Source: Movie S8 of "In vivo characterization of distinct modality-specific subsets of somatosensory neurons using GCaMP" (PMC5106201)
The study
The authors image the calcium sensor GCaMP in sensory neurons of the dorsal root ganglion (DRG) in live, anaesthetised mice, while mechanical, cold or hot stimuli are applied to the hind paw on the same side, with or without inflammatory agents.

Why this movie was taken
It is the second of a before/after pair testing prostaglandin E2 (PGE2), an inflammatory mediator. Movie S7 was taken before PGE2; this one 10 min after PGE2 (10 nmol) was injected into the hind paw. During the movie the paw is briefly immersed in 55 °C water; the frame at which this happens is not stated. The mouse expresses GCaMP3 (Pirt-GCaMP3, heterozygous); green fluorescence is brighter when calcium rises. Single panel: cell bodies in the exposed L4 DRG, one confocal plane. 71 frames, acquired at 1.54 per second (about 0.65 s apart, about 46 s in all); playback is accelerated. No clock or scale bar is visible in the first and last frames.

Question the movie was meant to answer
After PGE2, does GCaMP3 fluorescence in DRG neurons change when the paw is heated, and if so in which cells, when and how strongly?

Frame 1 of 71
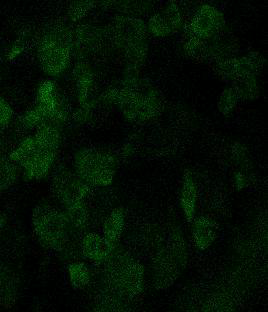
The cells in view are sensory neuron cell bodies in the L4 ganglion, which sends axons to the hind paw and into the spinal cord. The Pirt promoter drives GCaMP3 in most DRG neurons, according to other work. Heat never reaches these somata: it opens channels such as TRPV1 in the skin endings, and the resulting spikes travel up the axon and invade the soma, where voltage-gated channels admit calcium. GCaMP3 therefore reports, with a lag and summed over spikes, which neurons fired. PGE2, injected 10 min ago, is known to act on EP receptors: in mouse DRG neurons and transfected cells it sensitises TRPV1 mainly through EP1 and PKC, which lowers the channel's heat threshold, while EP4 and PKA enlarge its current without shifting that threshold (PMC1074353). It is also thought to ease opening of sodium channels such as Nav1.8. The test is whether 55 °C, already noxious, now recruits more neurons or drives each harder.

For now the ganglion looks quiet. The somata, small and large, show only dim, fairly even GCaMP3, and several have a darker centre, as expected where the sensor is kept out of the nucleus. A few cells on one side are modestly brighter, which could be sensor level, focal depth or resting calcium; one frame cannot separate these. No neuron stands out as strongly active, so PGE2 has probably not provoked intense firing across this population, though weak or intermittent spiking could go undetected.

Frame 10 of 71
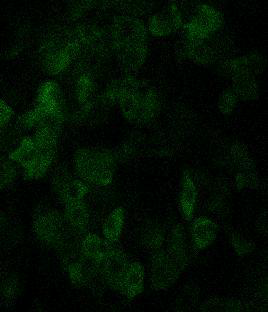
The neurons stay at rest through these first 6 s or so: no soma shows a sustained GCaMP3 rise, so there is no sign yet that a heat-evoked volley has reached the ganglion. Several somata do change outline or gain a clearer dark nucleus, but they shift together and partly return, as when the tissue moves through the confocal plane, probably with breathing; this is not calcium entry.

The modestly brighter group noted earlier keeps its brightness throughout, including while neighbours slip in and out of focus. A burst of spikes should give a rise followed by decay over seconds, so this steadiness favours a fixed difference, such as more sensor or higher resting calcium, over bursts of firing, although regular tonic firing could also look flat. Ten minutes of PGE2 has therefore not produced obvious spontaneous bursting here, which fits sensitised endings still awaiting a stimulus, but sensitisation itself remains untested.

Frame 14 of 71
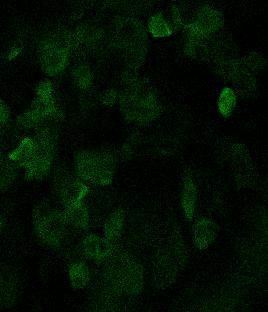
Several neurons have probably begun to fire together, and this looks like the first heat-evoked volley reaching the ganglion. Between frames 13 and 14, within about 0.65 s, a small oval soma at the ganglion's sparser edge goes from barely visible to the brightest in view. GCaMP3 also rises in a compact soma elsewhere, along the edges of a wedge-shaped soma in the steadily brighter group, and more weakly as a narrow strip that is one side of a small soma with a dark nucleus. Most neighbours stay at rest. Focus alone explains this poorly, because the tissue sat in a similar plane several times before frame 12 and these cells were dim then; a thin profile at the ganglion's margin that shows at frames 12 and 14 but fades between them is better explained by movement.

Near-synchrony across scattered somata suggests a shared input from the paw. Even slow C fibres would cover those few centimetres in roughly a tenth of a second, so one frame cannot separate fibre types. Whether the rise lasts, and whether PGE2 enlarged it, remain open.

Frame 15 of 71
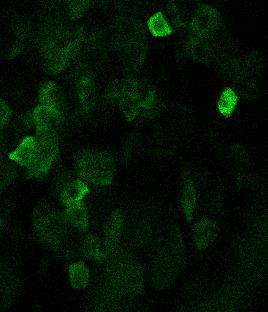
The heat-evoked volley now looks real: the neurons that began to respond one frame ago have kept gaining calcium, which points to continuing spike trains rather than a single spike. The oval soma at the sparser edge and the compact soma brighten strongly again within 0.65 s. Within the steadily brighter group, the wedge-shaped soma now stands out as a whole cell, and below it the soma that showed only a narrow bright strip gains signal around its dark nucleus, so this ring-like cell is a responder too. A small soma lower down and the wedge's rounded neighbour rise just above their resting range.

Tissue movement still reshapes some central profiles, but it cannot explain this, because several neighbours stay level or dim while the active cells brighten in place.

The strongest responders are among the smaller somata, while large ones stay dim; that fits C or Aδ heat nociceptors, though without a scale bar the class is a guess. Spiking probably outpaces calcium clearance here, so no peak is visible yet.

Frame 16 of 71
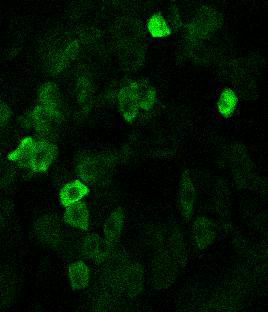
The volley is still building about 1.3 s after it was first visible, and recruitment looks staggered. The ring-like soma, modest one frame ago, now has strong GCaMP3 signal all around its dark nucleus, so it has joined the strong responders. Later threshold crossing as heat penetrates the skin, slower conduction or a lower spike rate could each explain its lag.

The compact soma gains most, the oval soma rises less than before, and the wedge-shaped one keeps climbing. Calcium entry may be nearing balance with clearance in the oval cell, though parts of the compact soma are now at the display's ceiling, which would hide further gain.

Part of the change is the tissue moving through the plane: a large soma beside the ring-like cell loses its outline while several dim neighbours sharpen. Focus probably helps complete the ring, but its brightest side also intensifies. Two adjoining central somata, the rounded neighbour of the wedge-shaped cell and the soma touching the ring-like cell are new recruits. Each is now about twice its resting signal, a level that none of them reached as the tissue moved through its range of planes before the heat.

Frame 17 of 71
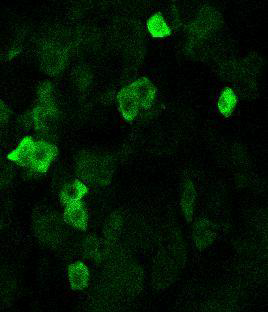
The heat response is strengthening in the newer recruits. The two adjoining central somata gain GCaMP3 signal around most of their cytoplasm, and the wedge-shaped cell and its rounded neighbour both brighten by about half, as does the soma touching the ring-like cell; the small soma lower down gains more modestly. Many other neurons stay dim or fade, so a general brightening cannot explain this, though changed focus may add to it. The later cells probably have higher thresholds or slower firing, or their endings warmed later.

The compact and oval somata stay strong with little further gain, fitting a plateau or, in the compact cell, the display ceiling. The ring-like cell loses much of its signal on one side but stays bright on the other. Such a patchy drop within 0.65 s is more likely movement through the plane than calcium clearance, so the cell's calcium load is probably still high and this section simply cuts less of it.

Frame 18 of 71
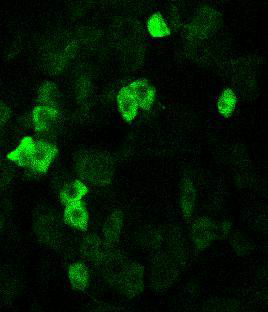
The later-recruited neurons are still accumulating calcium about 2.6 s after the response appeared, while the earliest have stopped rising. The two adjoining central somata brighten steeply again around their dark nuclei, while nearby large somata stay dim. The soma touching the ring-like cell also gains, as does the wedge's rounded neighbour, which suggests their spikes are still arriving faster than calcium is cleared.

A neuron next to the wedge-shaped pair now shows a bright, partial ring of cytoplasm. It is probably a late recruit: its signal has been above its resting range since frame 15 and is now more than twice it, although its edge also sharpened, so focus adds to the step.

The compact soma holds level, the wedge-shaped cell and the small soma lower down gain a little, and the oval soma is slightly below its best; none shows a clear decay. The ring-like cell stays bright on one side without regaining its full ring, so movement remains the likelier cause of its earlier drop. Staggered onset probably reflects differing heat thresholds or skin depths; PGE2's contribution cannot be separated here.

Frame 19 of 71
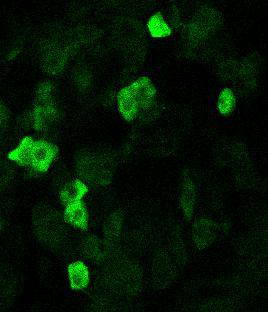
The heat response has now lasted about 3 s, and calcium is probably still climbing in a few neurons while most of the others hold. The rounded neighbour of the wedge-shaped cell brightens around a now distinct dark nucleus, and the small soma lower down brightens by half across its whole profile. Both also sharpen, so focus may add to the gain, but continued spiking outpacing calcium clearance fits their stepwise rise over earlier frames.

The partial ring beside the wedge-shaped pair breaks into blurred patches within 0.65 s. That is too fast and patchy for clearance, and its signal stays above the resting range, so the cell has probably slipped partly out of the plane with its calcium still raised. One of the two central somata also dims on its outer side while its partner stays bright; so uneven a loss is again better explained by movement than by clearance.

The compact soma and the ring-like pair stay high; the oval soma dips but gives no convincing decay from one frame, which suggests firing has not stopped. Large somata remain dim, so the response stays selective.

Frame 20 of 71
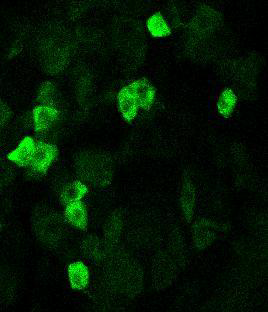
About 4 s after it first appeared, the heat response is at its fullest: the small soma lower down, the central pair, the wedge-shaped cell and the compact soma are all at or near their strongest GCaMP3 signal, while the oval soma is a little below its own earlier best. Spiking has probably continued, although a calcium load that clears slowly could also hold the signal up for a while after firing stops.

The neuron beside the wedge-shaped pair, blurred into patches one frame ago, again shows a bright arc of cytoplasm around a darker centre, now about three times its resting signal. Loss and return within about 1.3 s fits movement through the plane, so this cell is a late responder whose calcium stayed high while it was partly out of focus. Likewise, the central soma that had dimmed on its outer side regains its ring, confirming that the dip was not recovery. The wedge's rounded neighbour loses its crisp nucleus without much change in signal, which is focus rather than decay.

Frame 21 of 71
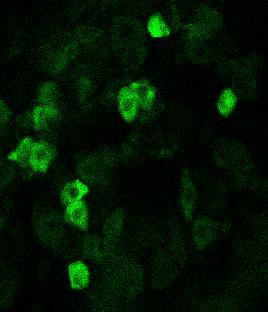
The responding neurons still carry a heavy calcium load about 4.5 s after onset. The compact and oval somata, the small soma lower down and the central pair all keep strong GCaMP3 signal, although most of them slip slightly below the previous frame. Either firing continues or clearance is slow; one step taken in a shifted plane cannot show decay.

The ring-like cell again shows bright cytoplasm all around its nucleus, about as strongly as at frame 16. Its calcium was therefore probably high throughout, and the sections in between cut less of it.

The wedge-shaped cell, an early responder, loses much of its signal within 0.65 s but keeps a bright tip. Early recovery is possible, but clearance should lower the whole soma more evenly and gradually. The arc-shaped neighbour also breaks up while the rounded neighbour's nucleus becomes distinct, the same combination as in frame 19, so movement is the likelier cause. Large somata remain dim.

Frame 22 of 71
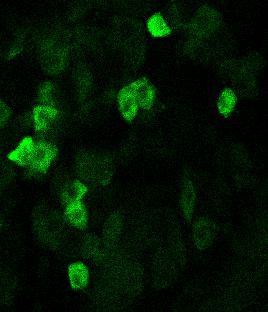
The responders have probably begun to clear calcium about 5 s after onset. The tissue is back in a plane very like that of frame 20, and every responding soma is somewhat weaker than it was then. The compact, wedge-shaped and arc-shaped cells have lost under a tenth of their rise; the oval soma, the central pair and the soma touching the ring-like cell have lost about a seventh to a fifth, and the ring-like cell and the small soma lower down about a quarter. Large and unresponsive somata keep their signal, so neither focus nor bleaching explains this well. Spiking has probably slowed, because the endings adapt or the paw has left the water, so that pumps and stores now remove calcium slightly faster than it enters.

The wedge-shaped cell regains most of its signal within 0.65 s, strongest along its outer side and tip, while the arc-shaped neighbour regains its outline and the ring-like cell loses signal mainly on one side. Such opposite changes in adjoining cells fit the shifted plane, and show that the wedge's calcium had stayed high at frame 21. No new neuron is convincingly recruited, and the large somata remain dim.

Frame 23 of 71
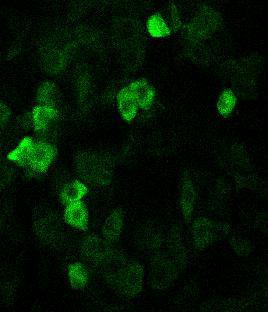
The heat response is still strong about 6 s after onset but is slowly waning. The tissue now lies in a plane like that of frame 18, and compared with then the compact and oval somata, the wedge-shaped cell and its rounded neighbour, and the central pair are all weaker, by roughly a tenth to a quarter of their rise. The soma touching the ring-like cell has changed little, and the arc-shaped cell is brighter, so the latest recruits still hold their load. Firing probably continues in some cells at a lower rate while others have begun to clear calcium.

The small soma lower down falls sharply across most of its profile and its outline softens. It was just as weak in this plane at frame 18, between stronger moments, so most of this drop is movement.

The ring-like cell again shows cytoplasm all around its nucleus, and the soma touching it gains a distinct nucleus, consistent with calcium still raised in both. Several dim neurons nearby sharpen together but remain far weaker than the responders, which points to a shift of plane rather than new recruitment.

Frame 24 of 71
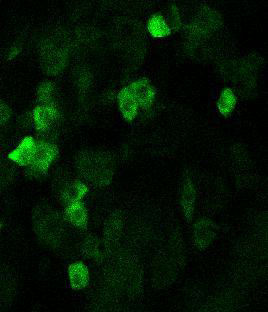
The responders still carry a substantial calcium load about 6.5 s after onset, but the decline is now shared. In a plane like those of frames 20 and 22, all of them are weaker again. The wedge-shaped, arc-shaped and compact somata have kept most of their rise since frame 20, the oval soma, the rounded neighbour, the central pair, the ring-like cell and the soma touching it have lost between a fifth and two fifths, and the small soma lower down rather more. That soma regains a crisp outline within 0.65 s, so its drop one frame ago was mostly movement, yet it returns to a lower level each time it comes back into view, as expected if calcium is being cleared as well.

The wedge-shaped cell also brightens in this frame while its rounded neighbour, the ring-like cell and the soma touching it lose signal, the ring-like cell mostly on the side that dropped before. Opposite steps in touching cells fit a shifted plane laid over the slow fall.

Slowing spikes with continued extrusion of calcium would explain both the fall and its differing pace. No new neuron is convincingly recruited, and the large somata remain dim.

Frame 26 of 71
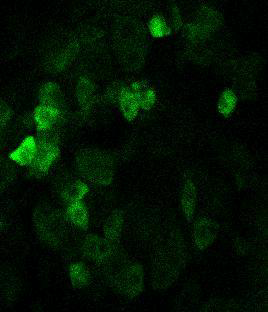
Calcium clearance is now uneven across the responders about 8 s after onset. The wedge-shaped cell keeps very strong GCaMP3 signal and its arc-shaped neighbour shows cytoplasm around most of its nucleus, both as strong as before or stronger, so these late peaks still carry a high calcium load, from continued firing or slow clearance.

The compact soma, by contrast, loses about a quarter of its signal in two frames, first from its margin, and the oval soma, the soma touching the ring-like cell and the central pair are also dimmer. All of them had already been falling, so this is probably clearance continuing as firing slows. The small soma lower down falls abruptly as a large dim soma beside it gains an outline; that repeats its frame 23 dip, so a shifted plane accounts for much of the step but not for its lower level overall. The outer central soma has lost part of its ring in both new frames, and so uneven a loss suggests movement as well. Several dim neurons sharpen without approaching responder strength, so no new recruitment is convincing.

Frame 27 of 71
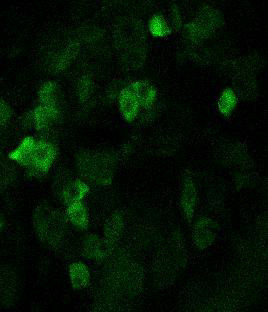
Most responders are now well into recovery about 8.5 s after onset, and as a group they have lost about half of their peak rise. The wedge-shaped cell dims sharply except at its tip and upper edge, and the arc-shaped neighbour blurs, while the rounded neighbour's nucleus becomes distinct. That is the combination seen in frame 21, so the tissue is probably back near that plane, and the comparison is telling: the compact and oval somata have lost about a third of their rise since then, the central pair and the soma touching the ring-like cell about two fifths, the ring-like cell more than half, and the small soma lower down about four fifths. The wedge-shaped cell is the exception, being stronger than at frame 21, so its drop in this frame is movement rather than sudden clearance.

The small soma regains a crisp outline and visible cytoplasm but little of its signal, which focus cannot explain. Both central somata again show cytoplasm around darker nuclei, so the outer one's broken ring was partly movement. Spike input has probably fallen below what pumps and stores can remove. No new neuron is convincingly recruited.

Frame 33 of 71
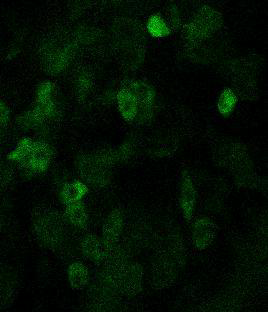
The responders continue to clear calcium about 12 s after onset, and the first has finished. Over roughly 4 s, GCaMP3 signal in the small soma lower down falls to its resting level while its outline stays crisp and its nucleus distinct, so focus does not explain the loss. The soma touching the ring-like cell and the central pair also fall, most clearly the outer central soma, and the wedge's rounded neighbour fades with them. Firing has probably slowed or stopped, because the paw left the water or its endings adapted, letting pumps and stores remove calcium faster than it enters.

Recovery is uneven: the compact soma barely changes over this interval and the oval soma falls only slightly, each keeping about half of its peak rise, which suggests heavier loads, longer firing or slower extrusion. The wedge-shaped cell regained its signal just after frame 27 and then lost about a third of its rise over the next few frames. Its sharp drop in the last 0.65 s coincides with the ring-like cell regaining its full ring, so that step is mostly a shifted plane. No new neuron is recruited.

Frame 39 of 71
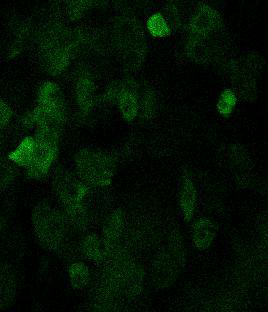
Calcium is still clearing from the responders about 16 s after onset, and four of them are back near rest. The outer central soma and the soma touching the ring-like cell have joined the small soma lower down at their resting GCaMP3 level, and the arc-shaped cell is little above its own. The wedge-shaped and ring-like cells still brighten and dim in opposition as the plane moves. At comparable planes, however, both decline: each return of the wedge's full outline, or of the ring-like cell's ring, is weaker than the last. The spindle-shaped and rounded somata at the sparser edge hold their low signal, so bleaching or general dimming explains this poorly.

Spike input has probably fallen below the rate at which pumps, stores and mitochondria remove calcium, although slow GCaMP3 kinetics also prolong the decay. The compact and oval somata still stand out, each with a little over two fifths of its peak rise and only modestly dimmer than 4 s ago, perhaps from longer firing, larger loads or slower clearance. No new neuron is convincingly recruited.

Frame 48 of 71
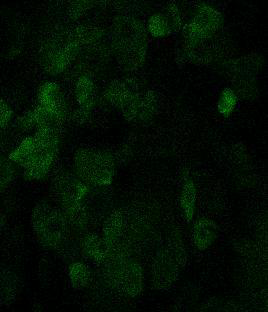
Most heat responders are at or near rest about 22 s after onset, and the compact soma is now catching up. Its GCaMP3 signal falls over several seconds from among the strongest in view to well below the oval soma's, with only about a tenth of its peak rise left. Movement cuts into its outline at times, but it stays dim when a broad profile returns, so calcium clearance is the better explanation. The wedge-shaped cell also fades stepwise through repeated returns of its outline, until it barely exceeds its rounded neighbour.

The oval soma is now the brightest. It has lost about a third of what remained at frame 39, but still holds roughly a third of its peak rise. It may have fired longer, or its pumps and mitochondria may clear calcium more slowly; this movie cannot separate these. Its persistence, with the spindle-shaped and rounded cells holding their low signal, argues against bleaching as the main cause.

A large soma near the compact cell brightens and fades as its outline sharpens and blurs, so it is probably not a new recruit. No second volley is evident.

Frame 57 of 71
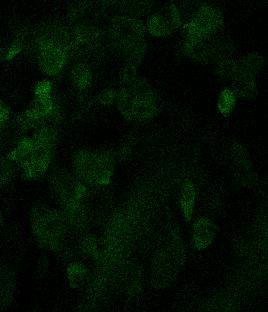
Nearly all the responders are at baseline about 28 s after onset. The compact soma reaches its resting GCaMP3 level within the first few frames of this interval and shows a darker nucleus, so it now looks like its resting neighbours. The wedge-shaped cell drifts down to rest with its outline mostly preserved. The ring-like cell shows a slightly brighter ring once or twice when the plane favours it, whereas the central pair stays at its resting level, which fits calcium largely cleared rather than merely hidden. Pumps and mitochondria are probably removing the last of the load with little or no new spiking.

The oval soma remains the exception, dimmer than before but still with about a fifth of its peak rise; longer firing or slower clearance could each explain this.

A narrow profile at the ganglion's margin brightens in the latest frame. It has flashed up and faded in this way since the first frames, before any heat response, so it marks a recurring plane of focus rather than a late discharge. No other cell joins it, so there is no second volley.

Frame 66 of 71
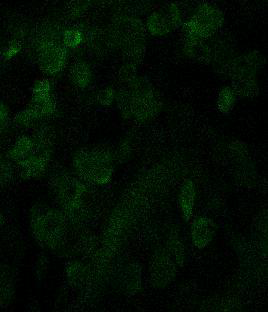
The last strong responder is nearly recovered: about 34 s after onset, the oval soma at the sparser edge no longer stands out. Its GCaMP3 signal holds for the first few seconds of this interval, then falls to only a little above its resting level. A dip one frame ago partly reverses, so movement deepened it, but the cell stays weaker than before while the nearby spindle-shaped and rounded somata change little. Calcium clearance is therefore likely, which makes this cell a slow recoverer rather than one with fixed high signal. The other responders stay near baseline.

A small ring-shaped soma near the ganglion's margin brightens in the latest frame around a dark nucleus, after showing more weakly about 1 and 3 s earlier, each time with the narrow marginal profile. That profile also appeared many times before without the ring, so the usual flicker of focus does not fully account for it. Over the same seconds a broad diffuse band, probably an axon bundle or other tissue from another depth, comes into view among the somata, so the ganglion is slowly drifting in depth and the drift probably reveals the ring. A late discharge in this one cell remains possible. No second population-wide volley is evident.

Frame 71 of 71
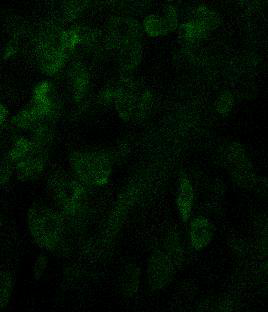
The ganglion ends the recording at rest, about 37 s after the heat response began, and no second volley appears. The oval soma's GCaMP3 signal returns to its resting level, while the spindle-shaped and rounded somata nearby hold. This supports calcium clearance, although the ganglion's slow drift in depth, which now carries the small soma lower down mostly out of view and spreads the diffuse band, may deepen its faintest moments. The small ring-shaped soma and narrow marginal profile brighten and dim together, twice within about 3 s. Rapid paired reversal on top of that drift fits a shifting plane, so a late discharge is the less likely reading, though it cannot be excluded for this one cell.

Overall, heat probably drove a selective, mostly smaller-celled subset: calcium rose over about 4 s, began to fall within the next second or two, was half gone about 9 s after onset, and then cleared at different rates, slowest in the oval soma. That fits a transient nociceptor volley outlasted by calcium removal. Whether PGE2 recruited extra neurons or strengthened their firing needs the same cells compared with Movie S7; this movie alone cannot show sensitisation.

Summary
Heat opens channels in nociceptor endings in the paw. Spikes travel to the DRG somata, where calcium enters and GCaMP3 brightens. PGE2 is known to sensitise these endings through EP receptors, lowering the heat threshold of TRPV1 (PMC1074353). For about 8 s the ganglion stayed at rest, without obvious bursting. At frame 14 (about 8.5 s) the oval and compact somata began to rise, with the wedge-shaped and ring-like cells just behind. The wedge's rounded neighbour, the soma touching the ring-like cell, a small soma, the arc-shaped cell and the central pair followed by frame 16. The population peaked near frame 20 (about 12 s), roughly 4 s after onset. In frames lying in the same plane (20, 22, 24, 30) every responder then fell, while unresponsive somata did not, so calcium clearance was under way from about frame 22. Tissue movement added flicker to single cells. About half of the rise was gone by frames 27 to 29 (about 17 to 18 s). The small soma reached rest by frame 33, the compact soma by about frame 50 and the oval soma only in the last few frames. There was no second volley. Slow drift in depth affects roughly the last 10 s.

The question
Yes: after PGE2, GCaMP3 rose strongly in about ten mostly smaller somata, to roughly three to eight times their resting brightness, while large somata stayed dim. The rise began at frame 14, was strong by frame 17, peaked near frame 20, was half gone by frames 27 to 29 and was largely over by frame 50, except in the oval soma. The compact and oval somata went from dim to the brightest in view. Amplitudes are only relative, and parts of the compact and wedge-shaped cells reach the display ceiling. The movie shows clearly which cells in this plane responded and when, but the immersion frame is unstated, so latency is unknown. This movie alone cannot show that PGE2 caused or enlarged the response. Movie S7, before PGE2, shows that heat alone already drove the same compact, oval and ring-like cells, the first two to nearly the same peak, together with a few weaker cells. The small soma, central pair, arc-shaped cell and soma touching the ring-like cell gave no rise at the corresponding places in S7, which would fit added recruitment. However, S7 is offset and cuts a different depth there, so those cells may simply not have been in its plane.

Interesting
1. Most responders touch another responder (frames 17 and 22: the wedge, central and ring-like pairs). This could reflect clustering of neurons serving the paw, chance, or coupling through satellite glia; in other work a nonselective gap-junction blocker on the ganglion reduced the number of neurons activated from the periphery (PMC9330736). The adjacency is clear, the cause a guess. Test: compare with shuffled positions and with depth-matched volumes before PGE2, then block gap junctions.

2. Recovery times differ: the small soma had lost about four fifths of its rise by 8.5 s after onset, whereas the oval soma took about 14 s to halve and roughly 30 s to lose as much. Firing duration or calcium clearance may differ. I am fairly confident of the difference, despite movement. Test: record spikes with calcium, evoke matched spike trains, and inhibit mitochondrial uptake or plasma-membrane pumps.

3. Recruitment appears staggered: first rises spread over about 1.3 s and half-maximal signal over about 2.6 s (frame 15 in the oval and compact somata, frame 19 in the small soma), perhaps through different heat thresholds, skin depths or spike rates. Confidence is moderate, because focus blurs onset. Test: image volumes rapidly during a timed heat ramp, with TRPV1 blocked and cells identified by marker afterwards.

